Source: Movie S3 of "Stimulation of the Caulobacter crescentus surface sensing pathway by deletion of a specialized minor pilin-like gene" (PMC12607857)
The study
The authors study how C. crescentus senses surfaces through its Tad pili, and test what the gene cpaL does in pilus production, attachment and production of holdfast, the adhesive that permanently attaches cells to surfaces.

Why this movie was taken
It shows the parent strain used as the reference for a cpaL deletion mutant. The strain is NA1000 pilA-cys with hfsA repaired (HF+), so it can make holdfast. Cells in complex medium (PYE) were put in a well of a PDMS microfluidic device and filmed at the glass-liquid interface. AF488-WGA, a green fluorescent lectin in the medium, binds N-acetylglucosamine in holdfast. Left panel: apparently phase contrast, showing cells. Right panel: apparently the green channel, showing labelled holdfast. The printed clock runs from 00:00 to 41:40, probably min:s, or about 25 s per frame over 101 frames; the methods instead state one image every 5 s for 30 min, so the true interval is unsure. A scale bar is drawn, but its length is not given.

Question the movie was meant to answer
In individual parent cells, how is the appearance of holdfast label timed relative to contact with the glass?

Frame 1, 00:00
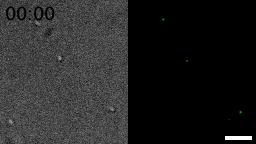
Caulobacter crescentus divides into a stalked cell and a motile swarmer, whose flagellum and Tad pili share one pole. From other work, surface contact that hinders pilus retraction, or that loads the flagellar motor, is thought to signal the swarmer to make holdfast at that pole within seconds to minutes, probably partly through cyclic-di-GMP and the activation of polysaccharide-synthesis enzymes (PMC6581867). Swarmers also make holdfast without contact, on a slower developmental schedule, as they become stalked cells (PMC3689610). This strain can do either because its hfsA is repaired; the pilA-cys change allows pilus labelling, but pili are not seen here. The lectin reports N-acetylglucosamine exposed in holdfast, so a cell that lands dark and later gains a focus gives the delay from contact to adhesive.

At the start, the glass is sparsely colonised, and some cells already carry holdfast: three compact lectin foci match the positions of three small bright cell bodies. Those cells' contact and secretion preceded the recording, so they cannot show which came first; they may have arrived with holdfast already made. A much fainter fourth focus, left of the lower-right cell, has no visible body and may be shed holdfast. Another bright cell, near the lower left, has no detectable focus, as does a darker body near the top. These may be unlabelled swarmers or cells above the focal plane, and one frame cannot show whether either is attached.

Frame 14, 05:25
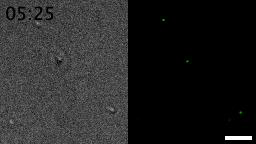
The three holdfast-bearing cells are behaving as permanently anchored cells: their lectin foci stay put for more than five minutes. The middle cell's body stays round and compact, as if standing upright on one pole, the posture common in newly attached Caulobacter (PMC6581867); its dark, smeared look at 05:25 is probably a blurred body crossing it, since one lies beside it at 05:00. Its focus, faint at first, becomes about twice as bright, while the upper-left focus gains only about a tenth and the lower-right one fluctuates. A shared focus or labelling effect is therefore unlikely to explain the whole gain, and its holdfast is probably still growing, although slow lectin binding could contribute.

The cell near the lower left also keeps its place. A trace of label flickers at one spot beside it from 02:05, so it may carry a very small holdfast near the detection limit, or be held by pili or another weak contact.

The darker body seen at the start does not land: it moves past the middle cell in short steps and fades by about 01:40. That is too slow for a swimming cell, so it is probably a body drifting just above the glass. No dark cell has yet landed and become labelled, so contact-to-holdfast delay remains unmeasured.

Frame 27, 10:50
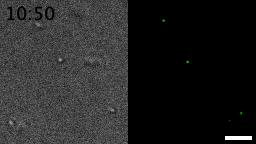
Unattached bodies wander over the glass without committing to it. One moves away from the middle cell after 05:50, passes to its right and then below it by 08:45, and another lingers in the upper right; each shifts only about one or two body lengths between 25 s views. A swimming Caulobacter would cross the field in that time, so these are probably drifting cells or small clusters slightly above the focal plane, not swarmers probing the surface. None becomes stationary or gains a lectin focus, and contacts too brief to resolve led to no stable attachment.

The three anchored cells keep both their places and their foci. The middle focus is now more than twice its starting brightness, the upper-left one has gained about a third, and the lower-right one is nearly level through this interval. That spread argues for cell-by-cell growth of holdfast rather than a general rise in label, although lectin binding is not excluded. In other work, lectin signal of attached cells rises for about the first 30 minutes of cell age and then levels off (PMC3689610).

The lower-left cell shifts between round and elongated outlines while staying put, as if pivoting on one pole, with only an occasional trace of label. The faint fourth focus left of the lower-right cell is unchanged since the start and still has no clear cell body; it may be shed holdfast. Contact-to-holdfast delay is still unmeasured.

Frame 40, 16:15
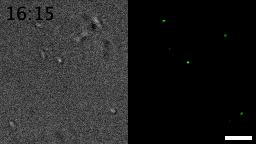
A new cell joins the glass between the upper-left and middle cells, giving the first usable landing. Its site is empty at 12:05. By 12:30 a faint elongated body is there with a barely detectable lectin focus near one end, and both persist to 16:15 while the body changes orientation, as a cell tethered at one pole would. Contact and detectable holdfast therefore fall within one 25 s interval of the printed clock. That suits rapid contact-stimulated secretion, but the cell may have arrived with a little holdfast already exposed. The focus rises only slightly by 16:15, so the deposit is still small.

A separate labelled group enters from the right by 14:35 and drifts leftward. By 16:15 several blurred bodies surround one focus, which suggests a rosette: cells joined pole to pole by shared holdfast. It is still moving, so its holdfast preceded any stable attachment here, showing that a focus alone cannot prove surface stimulation.

The three original cells remain anchored, and the middle focus keeps brightening while the lower-right one is level. The lower-left cell remains in place without a convincing focus.

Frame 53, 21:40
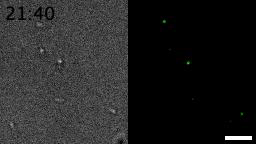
A second faintly labelled cell has joined the glass below the middle cell, again with body and label appearing together. The site is empty at 18:20; at 18:45 a faint elongated body is there with a trace of lectin label at one end. The label then stays put, while the body is lost from view from 19:10 to 20:00 and is clear again from 20:25. Probably the cell swung out of focus on its holdfast, although its departure and replacement by another cell cannot be excluded. Contact and detectable holdfast again fall within one 25 s interval, so no dark, landed phase is visible; the cell may have secreted at contact or arrived with holdfast exposed.

The rosette drifts past the anchored cells, its label blurring near them at 19:10, and leaves by 20:50 without sticking. Probably its holdfast is buried among its cells, or the group stays above the glass, so carrying holdfast was not enough to anchor it here.

The cell that landed by 12:30 shortens and lengthens in place, still tethered, and its focus remains weak, as expected for a small deposit. The lower-left cell shows only an occasional trace of label.

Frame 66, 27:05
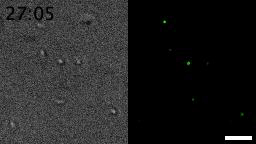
A third cell settles just right of the middle cell, and its adhesive appears with almost no visible delay. The site is empty at 21:40; at 22:05 a body is beside it and the first trace of lectin label is already at the spot where the focus then stays. By 22:30 the elongated body has swung about a body length to the other side of that spot, as a cell held at one pole would, and the focus becomes several times brighter by 27:05. Contact and label fall within one 25 s interval, which fits rapid contact-stimulated secretion, though a small holdfast exposed before landing remains possible.

The cell below the middle one gives good evidence of continuing secretion: its focus roughly triples over this interval, while the lower-right focus does not change. A shared focus or labelling effect is therefore less likely; probably its synthesis machinery keeps exporting polysaccharide after attachment, although slow lectin binding could contribute.

The lower-left cell shows its trace of label near one end more often than before, for example at 24:10 and 27:05, though it stays at the detection limit. If real, its holdfast is very small, so stable residence need not bring abundant adhesive.

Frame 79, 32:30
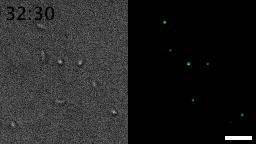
A newly arrived cell is holding to the glass without detectable holdfast, the first clear exception to the near-simultaneous landings. Its site, below and right of the middle cell, is empty at 27:05. A compact body is there at 27:30, elongated by 27:55; it looks very faint at 28:45, then stays through 32:30 while changing orientation, with no lectin focus. Pili or the flagellar pole probably hold it loosely, or its holdfast is still too small to detect. If it stayed put through the faint view, its dark phase already reaches five minutes, so contact does not always bring prompt, abundant secretion.

The cells that landed by 12:30 and 22:05 have probably added adhesive: the first focus roughly doubles over this interval and the second more than doubles. The focus below the middle cell also gains by more than half, while the three original foci barely change. Continued polysaccharide export would explain this, though slow lectin binding could contribute.

The lower-left cell's trace flickers around the detection limit and is not visible at 32:30, so it shows no sign of building up.

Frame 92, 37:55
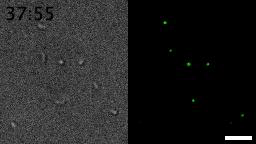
Attached cells continue to build up adhesive, while the newest arrival still holds on without any. The cell right of the middle one shows this best: its lectin focus rises fairly steadily and roughly doubles between 32:30 and 37:55, reaching several times its brightness at 27:05, about 16 minutes after landing. The focus of the cell that landed by 12:30 also strengthens by about half. The three original foci only flicker about a level, so a general rise in label is unlikely. Continued polysaccharide export probably explains the gain, although slow lectin binding remains possible.

The cell below and right of the middle one stays put, turning in place, still without a focus. If it has stayed since 27:30, its dark phase now exceeds ten minutes. Either it holds by pili or another weak contact that has not triggered detectable secretion, or its holdfast is hidden or too small.

The lower-left cell's trace of label returns near the same end at 34:10, 35:00 and 37:55; its recurrence at one spot makes a tiny holdfast likely. Blurred bodies near the glass at 36:15 are gone by 37:05, unlabelled.

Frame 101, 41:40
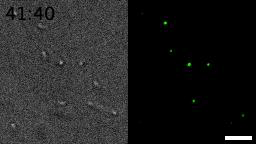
Cells are still colonising the glass as the movie ends, again with and without prompt adhesive. Near the upper-left corner, a trace of label absent at 39:10 appears at 39:35 beside a small bright body and strengthens by 41:40. The printed clock partly hides the site, so holdfast could have come first.

Left of the lower-right cell, an unusually long cell settles without a focus. A long curved body lies there at 38:45; one end stays put from 39:10, while the rest points downward at 39:35 and reaches the lower-right cell from 40:00. This swing about a fixed end suggests one filamentous cell, about twice normal length, held at one pole and perhaps now caught on its neighbour.

A labelled aggregate, probably another rosette, passes at 40:50 without sticking. The cell below and right of the middle one still lacks label, about 14 minutes after first being seen. The lower-left cell's faint trace persists.

The focus right of the middle cell dims at 38:20 and 40:00–40:25, then partly recovers, but it ends about five times brighter than at 27:05, so flicker does not account for its growth. The upper-left, middle and below-middle foci also brighten late, whereas the lower-right one does not; a focus change may add to several of these gains. Overall, landings with label cluster within one sampling interval, but stable contact does not guarantee detectable holdfast.

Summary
Caulobacter swarmers settle on glass by their pili and flagellar pole, then anchor with polar holdfast. From other work, contact that hinders pilus retraction or loads the flagellar motor is thought to trigger secretion; cells also make holdfast during development without contact. Here, three cells carried lectin-labelled holdfast at 00:00 and stayed anchored throughout, while blurred bodies, probably drifting above the glass, came and went. Three labelled cells joined at 12:30, 18:45 and 22:05, each at a site empty 25 s earlier, and a fourth, partly hidden by the clock, appeared near the upper-left corner at 39:35. The first three new foci then strengthened several-fold over minutes, as did the middle focus, while the lower-right one stayed nearly level; continued polysaccharide export is the likely cause. Other cells stayed without clear label: one from 27:30 to 41:40, a long, probably filamentous cell from 39:10, and the lower-left cell, which showed at most a flickering trace from 02:05. Labelled aggregates, probably rosettes, passed around 14:35–20:50 and at 40:50 without sticking. Pili and signalling were not imaged, so the trigger is inferred.

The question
Partly. In the three clearest landings, body and label first appear in the same view, between 12:05 and 12:30, 18:20 and 18:45, and 21:40 and 22:05, so detectable holdfast comes within about 25 s of arrival on the printed clock. A longer dark phase would have been visible: in the companion cpaL-deletion movie, two landed cells stay dark for about six to seven minutes on the same clock before a focus appears. The parent timing fits contact-stimulated secretion, but no landed parent cell is seen dark and then clearly labelled, so a holdfast exposed before landing cannot be excluded. The cell present from 27:30 lacks label for about 14 minutes, so timing varies. Sparse cells, faint label near the display's black level and an uncertain true interval prevent a precise delay or a population average.

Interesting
1. A cell below and right of the middle one holds its place from 27:30 without detectable holdfast. Pili may hold it without triggering secretion, or its deposit may be too small or hidden. I am fairly sure label is absent, less sure it is one continuous resident. Label PilA-Cys with maleimide dye, image more often, and apply flow.

2. Holdfast seems to grow after attachment: the focus below the middle cell brightens about five-fold between 21:40 and 32:30, and the one right of it about five-fold between 27:05 and 41:40, while the lower-right focus stays level. In fixed-age samples, lectin signal likewise rises over about the first 30 minutes of cell age and then levels off (PMC3689610). Confidence is moderate, since slow lectin binding or focus could contribute. Pulse with two lectin colours, or block synthesis after landing.

3. Exposed holdfast may not be enough for capture: labelled aggregates drift past, and a faint focus near the lower-right cell has no clear body at any time, perhaps shed adhesive. Confidence is low. Image rosettes in three dimensions, and add a membrane dye to find hidden cells.

